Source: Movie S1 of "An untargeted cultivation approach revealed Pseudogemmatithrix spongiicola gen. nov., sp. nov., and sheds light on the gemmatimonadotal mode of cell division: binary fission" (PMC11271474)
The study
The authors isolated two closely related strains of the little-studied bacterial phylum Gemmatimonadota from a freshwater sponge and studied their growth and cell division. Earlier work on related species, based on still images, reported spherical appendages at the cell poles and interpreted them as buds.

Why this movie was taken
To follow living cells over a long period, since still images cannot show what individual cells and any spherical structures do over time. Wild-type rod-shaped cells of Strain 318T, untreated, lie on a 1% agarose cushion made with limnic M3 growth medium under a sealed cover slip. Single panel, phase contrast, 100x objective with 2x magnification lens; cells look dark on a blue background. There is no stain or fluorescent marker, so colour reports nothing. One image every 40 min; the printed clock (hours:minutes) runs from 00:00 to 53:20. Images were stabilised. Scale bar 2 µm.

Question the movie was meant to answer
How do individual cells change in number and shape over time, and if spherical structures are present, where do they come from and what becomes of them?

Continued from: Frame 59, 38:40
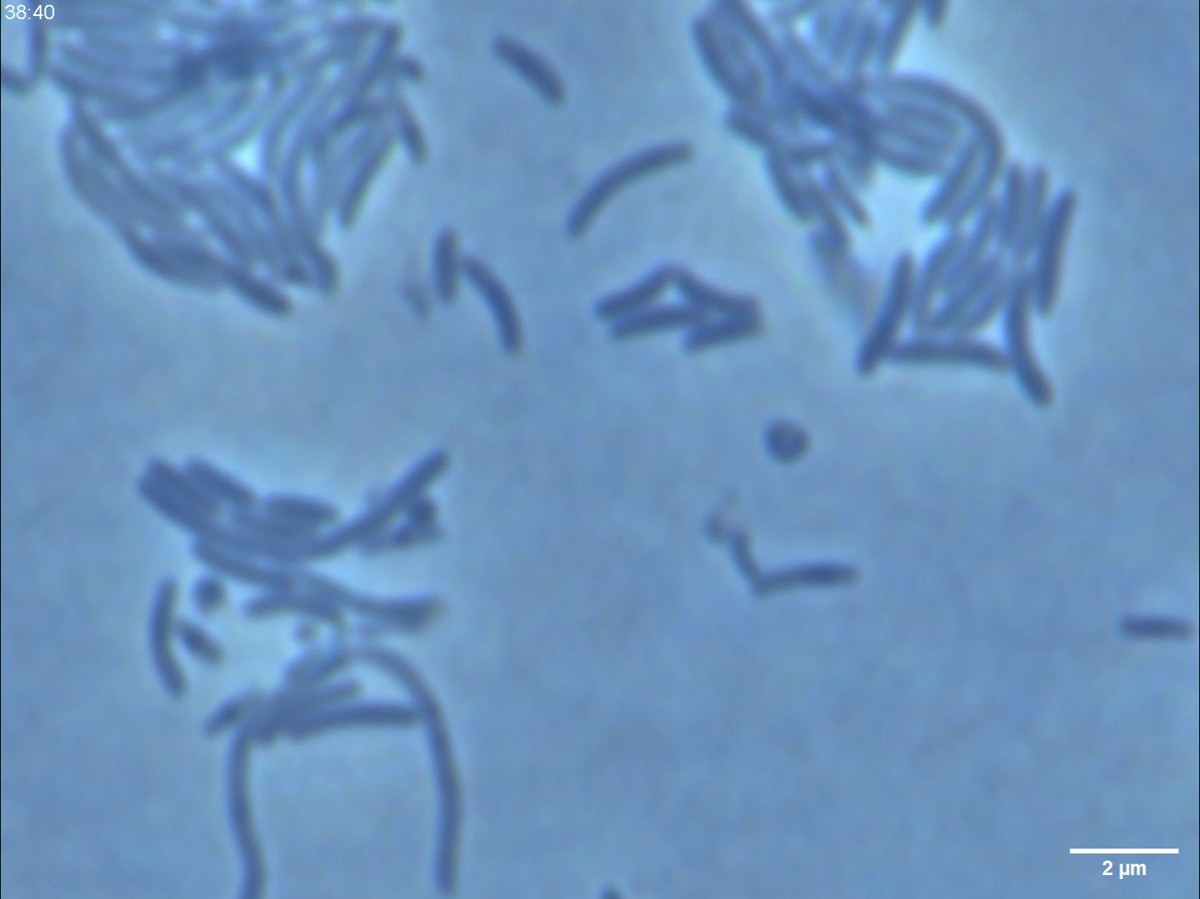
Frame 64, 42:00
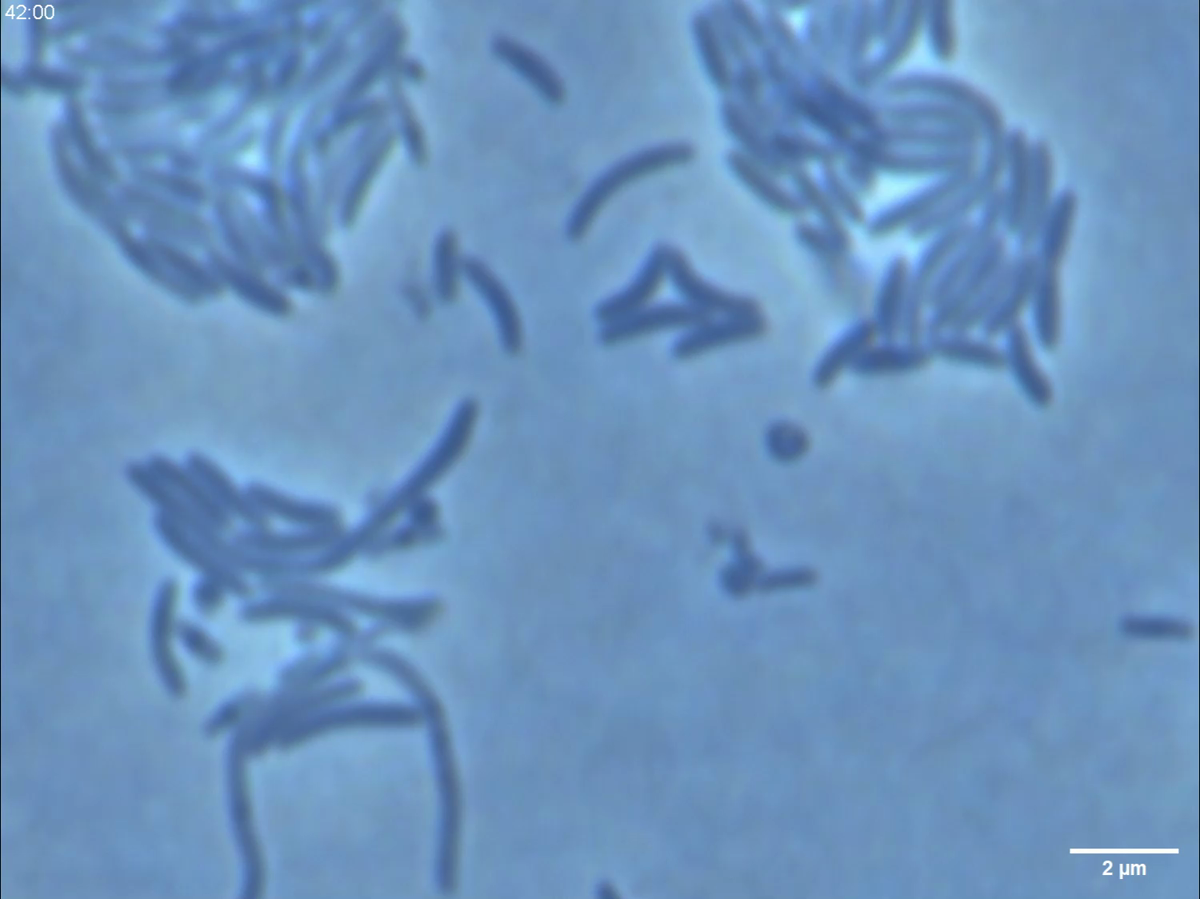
The third cell of the group where the first sphere formed now loses its rod shape: the rod beside the burst cell, unchanged to 41:20, carries a dark sphere about 0.7 µm wide by 42:00. The sphere sits at the pole touching the burst cell's remnant, and the rod's far end has drawn in by nearly 1 µm. As before, existing cytoplasm has probably flowed into a bulge where the wall failed. All three neighbours failed in turn, so shared poor condition is likely, though damage from the burst cell cannot be excluded. The first sphere remains compact and makes no rod.

Growing cells keep dividing, and faster. In the right-hand group, the base rod's two daughters, which separated by 31:20, now divide themselves: the one at the inner corner by 40:00, with its outer half swinging away, and the one along the base near midcell by 41:20. Those intervals of roughly 9–10 h are shorter than the 13–14 h of this lineage's first full cycle. The outer bent rod also splits by 40:40. The four central rods lengthen while still touching at their poles, so their arch rises. The upper-left cluster spreads, with more rods overlapping.

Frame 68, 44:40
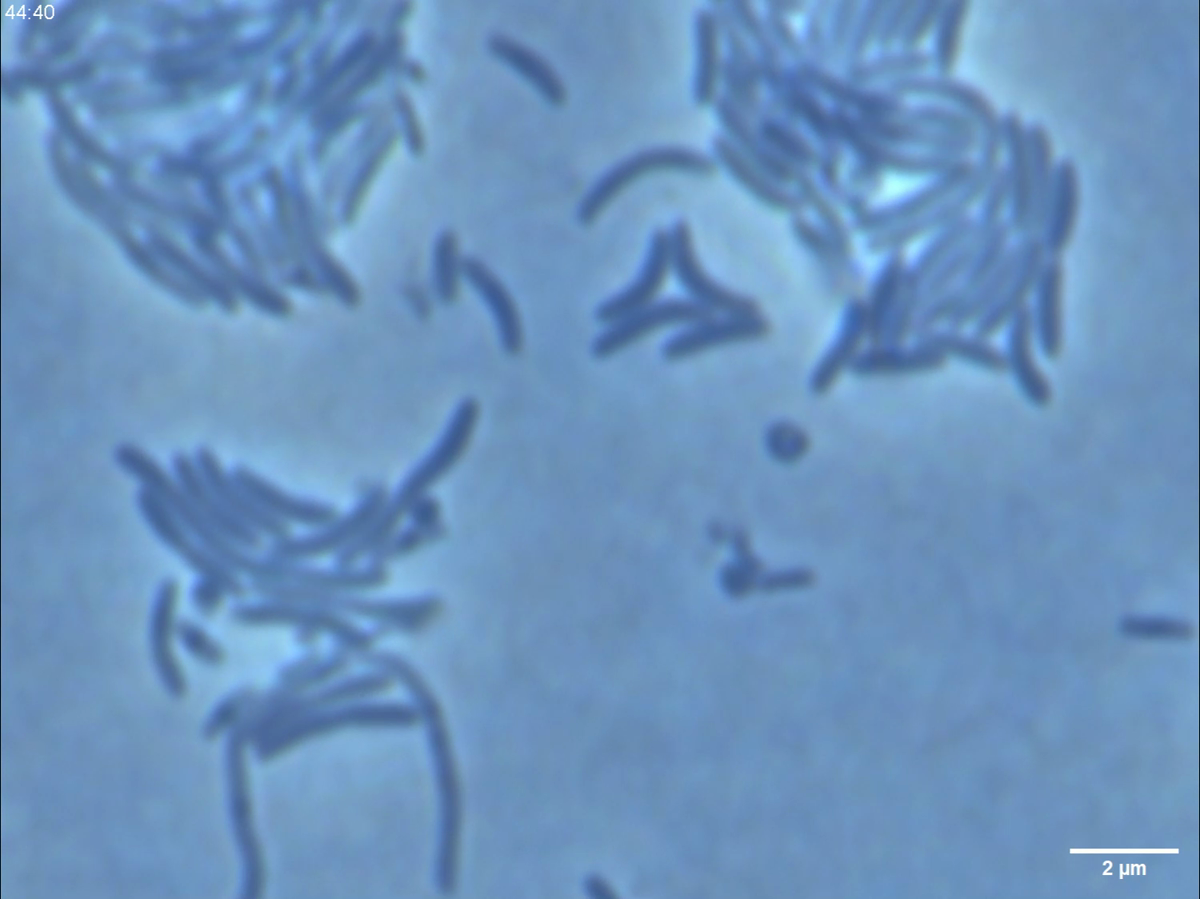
The growing microcolonies of Strain 318T are now shaped as much by crowding as by division. In the lower-left group, the long rod slanting out to the side separates along its length by 44:00, and by 44:40 the inner daughter lies offset beside the outer one, as expected when a finished septum lets sisters slip past each other. Other rods move suddenly: one in the same group juts past its neighbours by 43:20, and one at the lower edge of the upper-left cluster swings outward by 44:00. Growth within each group probably builds compression until a contact slips or a septum gives way.

The central four rods keep lengthening, and the upper pair's touching poles slip past each other until the two ends stand side by side, opening the arch into two prongs. The lone curved rod above them now reaches the upper-right cluster.

The new polar sphere barely changes after its abrupt appearance, and the first sphere also stays compact. Sphere formation is therefore fast, but rupture can be long delayed; neither sphere makes a rod.

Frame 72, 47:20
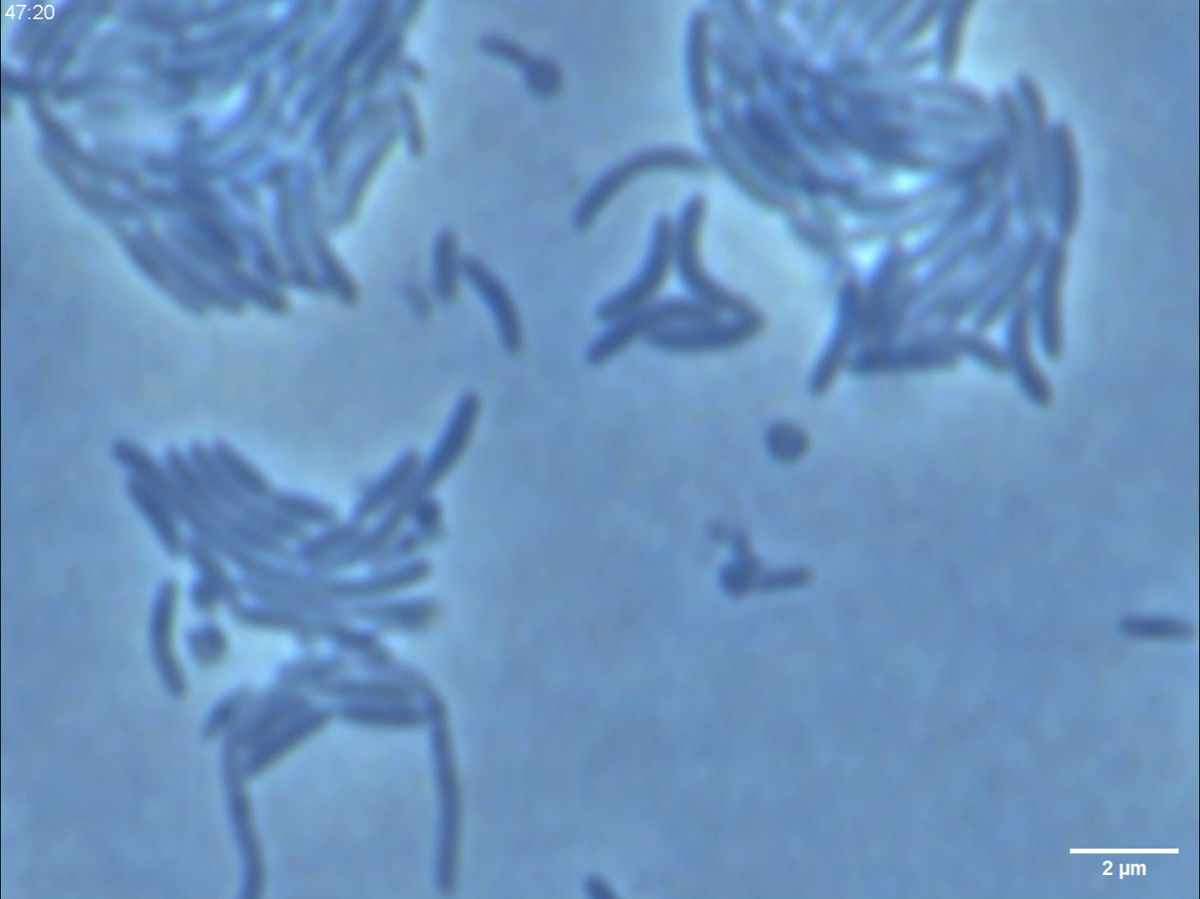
Two more rods of Strain 318T lose their shape within one 40-min step, which fits sudden wall failure rather than bud growth. The isolated rod between the two upper clusters, unchanged to 45:20, carries a sphere about 0.6 µm wide at one end by 46:00. The far pole hardly moves, so the sphere replaces roughly half the rod, and the remaining tail looks thinner, probably because cytoplasm flowed into the bulge. The short rod beside the lower-left group rounds up whole in the same step. They lie far apart, so a shared cue or chance is possible, but contact with a burst cell is not required.

Dividing cells continue alongside. In the lower-left group, the rod along the lower edge becomes two hinged rods by 47:20, and the outer left rod also appears split. In the central group, a lower rod swings against its neighbour by 46:00, while the upper-right cluster's internal gap narrows as rods crowd it. The older spheres hardly change and make no rods.

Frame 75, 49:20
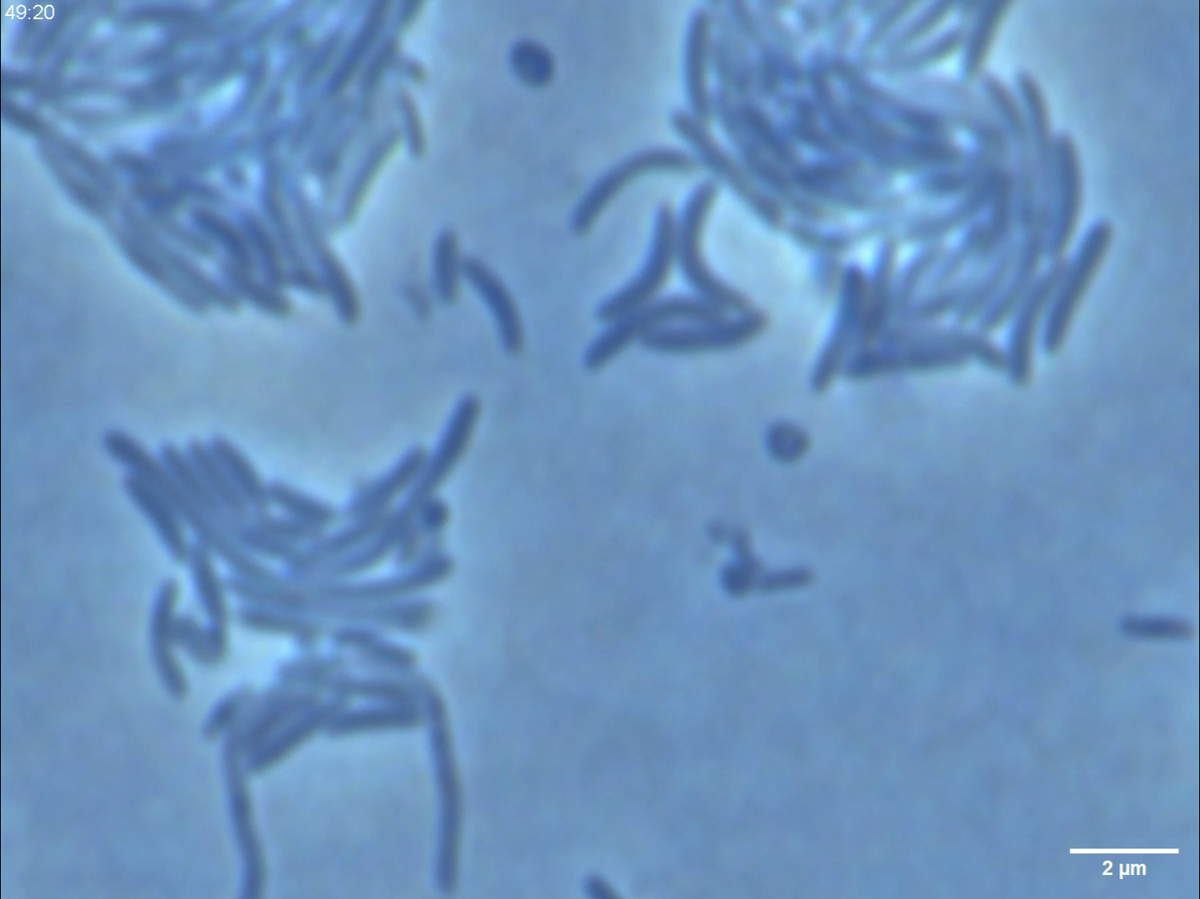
The isolated sphere-bearing rod of Strain 318T completes its rounding: its tail persists to 48:00, then by 48:40 the whole cell is one dark, oval body about 0.9 by 0.7 µm. The body is larger than the earlier sphere, has moved toward the vanished tail and keeps about nine-tenths of the cell's total contrast, so the remaining cytoplasm was probably drawn in rather than lost. This favours retraction over tail breakage, and makes budding unlikely here because the presumed mother has disappeared.

In the lower-left group, two spheres lie beside the curved rod, one from 35:20 and one from 46:00. Both lose their round outlines at 49:20, in the same step that a neighbouring rod swings down between them. The upper one can no longer be seen, and a bent strip remains where the lower one lay. They may be squashed, hidden or burst.

Growth pressure also reshapes the upper-right cluster. An outer rod separates from its end-to-end neighbour, tilting by 48:00 and swinging clear by 48:40, perhaps as a last envelope link gives way, while the protruding corner rod swings into line and another rod juts from the opposite edge. The other two isolated spheres persist without making rods.

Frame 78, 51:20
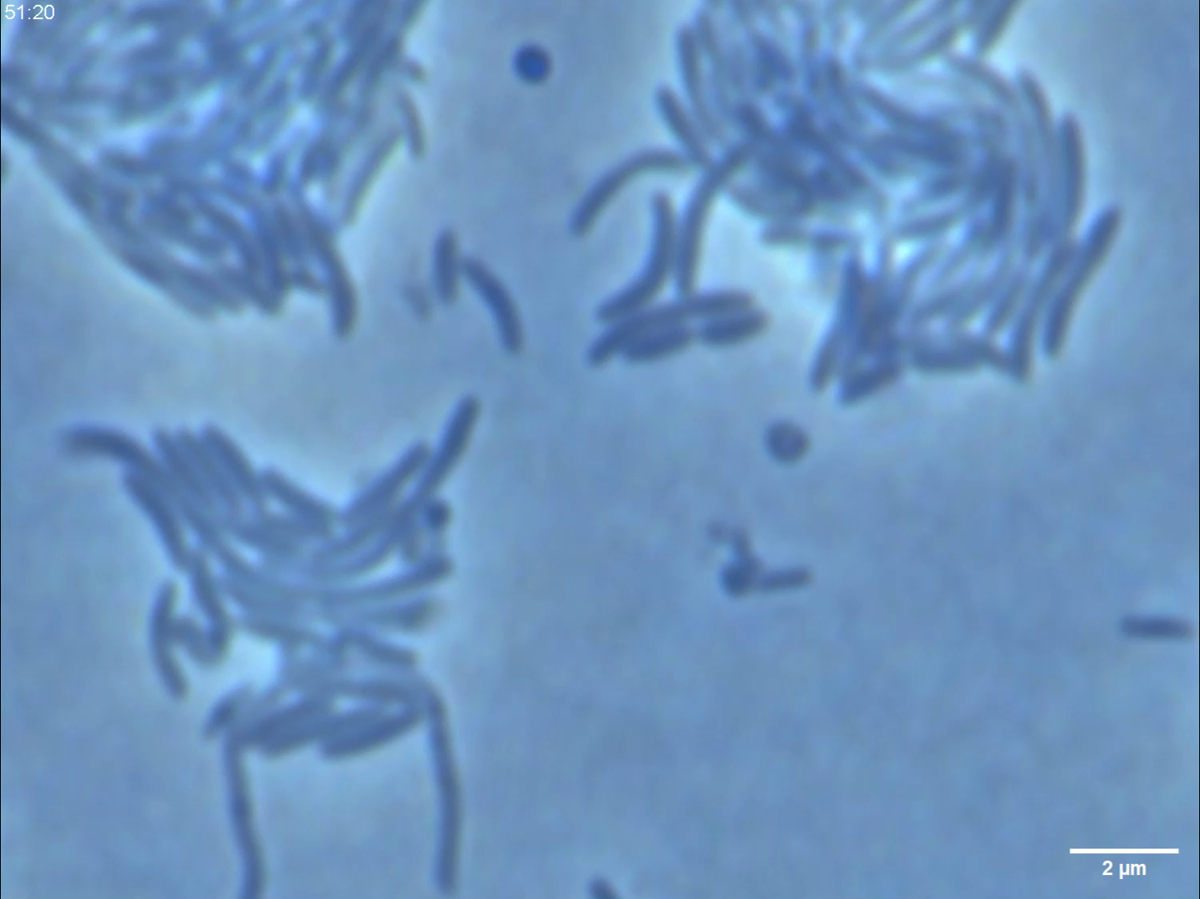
The rounded cell between the two upper clusters of Strain 318T now shrinks as it becomes nearly spherical: the oval body contracts to about 0.7 by 0.6 µm by 51:20, losing over a quarter of its area and about a fifth of its total contrast while its centre darkens. Probably little rod-shaping wall remains, so membrane tension and turgor set its form, and the cell is probably losing water and some contents. The first sphere likewise compacted after losing its tail, so this may be a regular step after rounding. It has not collapsed, and it makes no rod.

Dividing cells instead end their cycle with sudden releases. In the central group, the lower base rod becomes two short, near-equal rods by 51:20, and in the same step the right-hand upper rod swings free of the corner until it meets the upper-right cluster. Septum separation probably released stored bending. Along that cluster's lower edge, a long rod also splits, its inner half tilting outward.

In the lower-left group, the top outer rod juts out and bends by 50:00, then extends little further. Its blurred tip has probably lifted out of focus. The two spheres distorted there at 49:20 do not regain their outlines.

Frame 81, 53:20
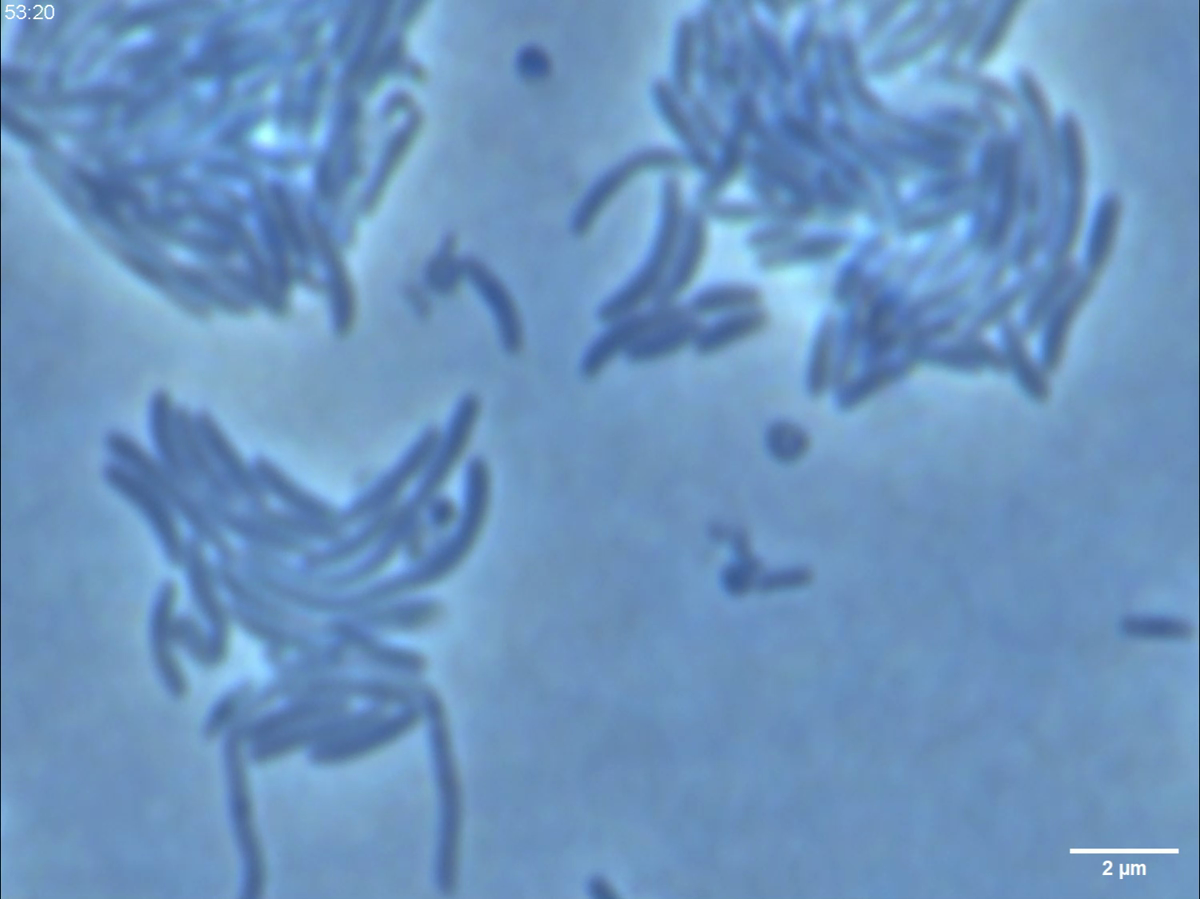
Another inactive rod of Strain 318T loses its shape within 40 min: the short cell in the three-cell cluster where a sphere burst at 32:40 is straight at 51:20, but by 52:00 has a sphere about 0.7 µm wide at one end and only a short tail. Cytoplasm has probably entered a bulge where the wall failed, and it stays there to 53:20. The rounded cell between the two upper clusters keeps shrinking and loses over a quarter more of its contrast, so its contents are probably leaking out. In the lower-left group, a rod bends outward by 52:00 and exposes the sphere that formed at 27:20, still round after about 25 h. The two spheres distorted beside the curved rod there do not recover their outlines.

Fission continues to the end. The central group's right-hand upper rod splits near its middle by 53:20; the near half falls against its neighbour while the far half stays at the cluster. The long rod beneath it also separates into two.

Over the whole recording, rods multiply by near-midcell division. Spheres arise by consuming existing rods, and some burst. None visibly produces a rod, so budding is unsupported here, though the cause of wall failure remains untested.

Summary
Strain 318T multiplies by lengthening at roughly constant width, narrowing or kinking near midcell, and separating into two similar rods. An FtsZ-guided septum probably does this, though no molecules are visible. Growth quickens after a slow start: one lineage divides at 06:00, 20:00, 31:20 and 40:00–41:20, so its intervals fall from about 14 h to 9–10 h. An isolated rod stays constricted until about 23:20, yet both daughters divide at 35:20, and their daughters only from 51:20. Active cells thus cycle in roughly 9–18 h. Growth builds crowded, partly stacked microcolonies, where contact and septum release swing rods abruptly.

Other rods barely grow. One already carries a polar sphere at the start, and it collapses by 01:20. From 26:40, several more become spheres, each appearing within one 40-min step as the rod shortens or disappears. Cytoplasm probably flows into a bulge where the peptidoglycan wall has failed. Tails may persist, or be lost as the remaining contents draw in (31:20, 48:40). Two of these spheres collapse, at 32:40 and 38:40, probably by lysis. The two that take in their tails then shrink; the first stabilises and persists for over 26 h to 53:20, as dense as an intact rod. Division and sphere formation continue side by side to the end.

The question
The movie answers clearly at the level of cell shape. Rods increase in number by near-midcell fission, shown at 06:00, 20:00, 23:20, 35:20 and 51:20. Where their formation is seen, spheres come from existing rods, at a pole or by whole-cell rounding, and consume the parent: 26:40–31:20, 35:20, 42:00 and 46:00–48:40 show this best. They then persist or collapse (01:20, 32:40, 38:40), and none visibly makes a rod, so budding is unsupported.

The movie answers only partly about mechanism and fate. Wall failure and lysis are inferred, persistent spheres may be alive or dead, 40-min gaps hide intermediates, and crowded clusters could conceal rare events. Two spheres beside the lower-left curved rod lose their outlines at 49:20, and their fate is unresolved.

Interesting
First, apart from the sphere present at the start, all followed spheres form only after about 26 h, from slow or inactive rods. Nutrient depletion, accumulating autolysins or imaging stress could expose weak wall maintenance, but neighbouring cells divide faster over the same hours, which argues against general starvation. The pattern is moderately secure, its cause unknown. Fresh-medium microfluidics, reduced illumination and fluorescent D-amino acid labelling of wall synthesis would separate these.

Second, inactivity does not always lead to rounding: the visible part of the long filament barely changes over 53 h, while the lone curved rod near the upper-right cluster lengthens slowly without visibly dividing. Dormancy, death with an intact wall, or blocked septation could explain them. Their behaviour is clear, their state is not. Viability dyes, FtsZ and DNA labelling, and transfer to fresh medium would tell.

Third, spheres appear to hold much of the rod's volume but need less surface, so envelope may be left over. It could fold, shed vesicles or remain as an empty wall sleeve; the curled remnants left after collapse may be such envelope. I am unsure, given sizes near the optical limit. Membrane dye with fast imaging, plus cryo-electron tomography, would test it.

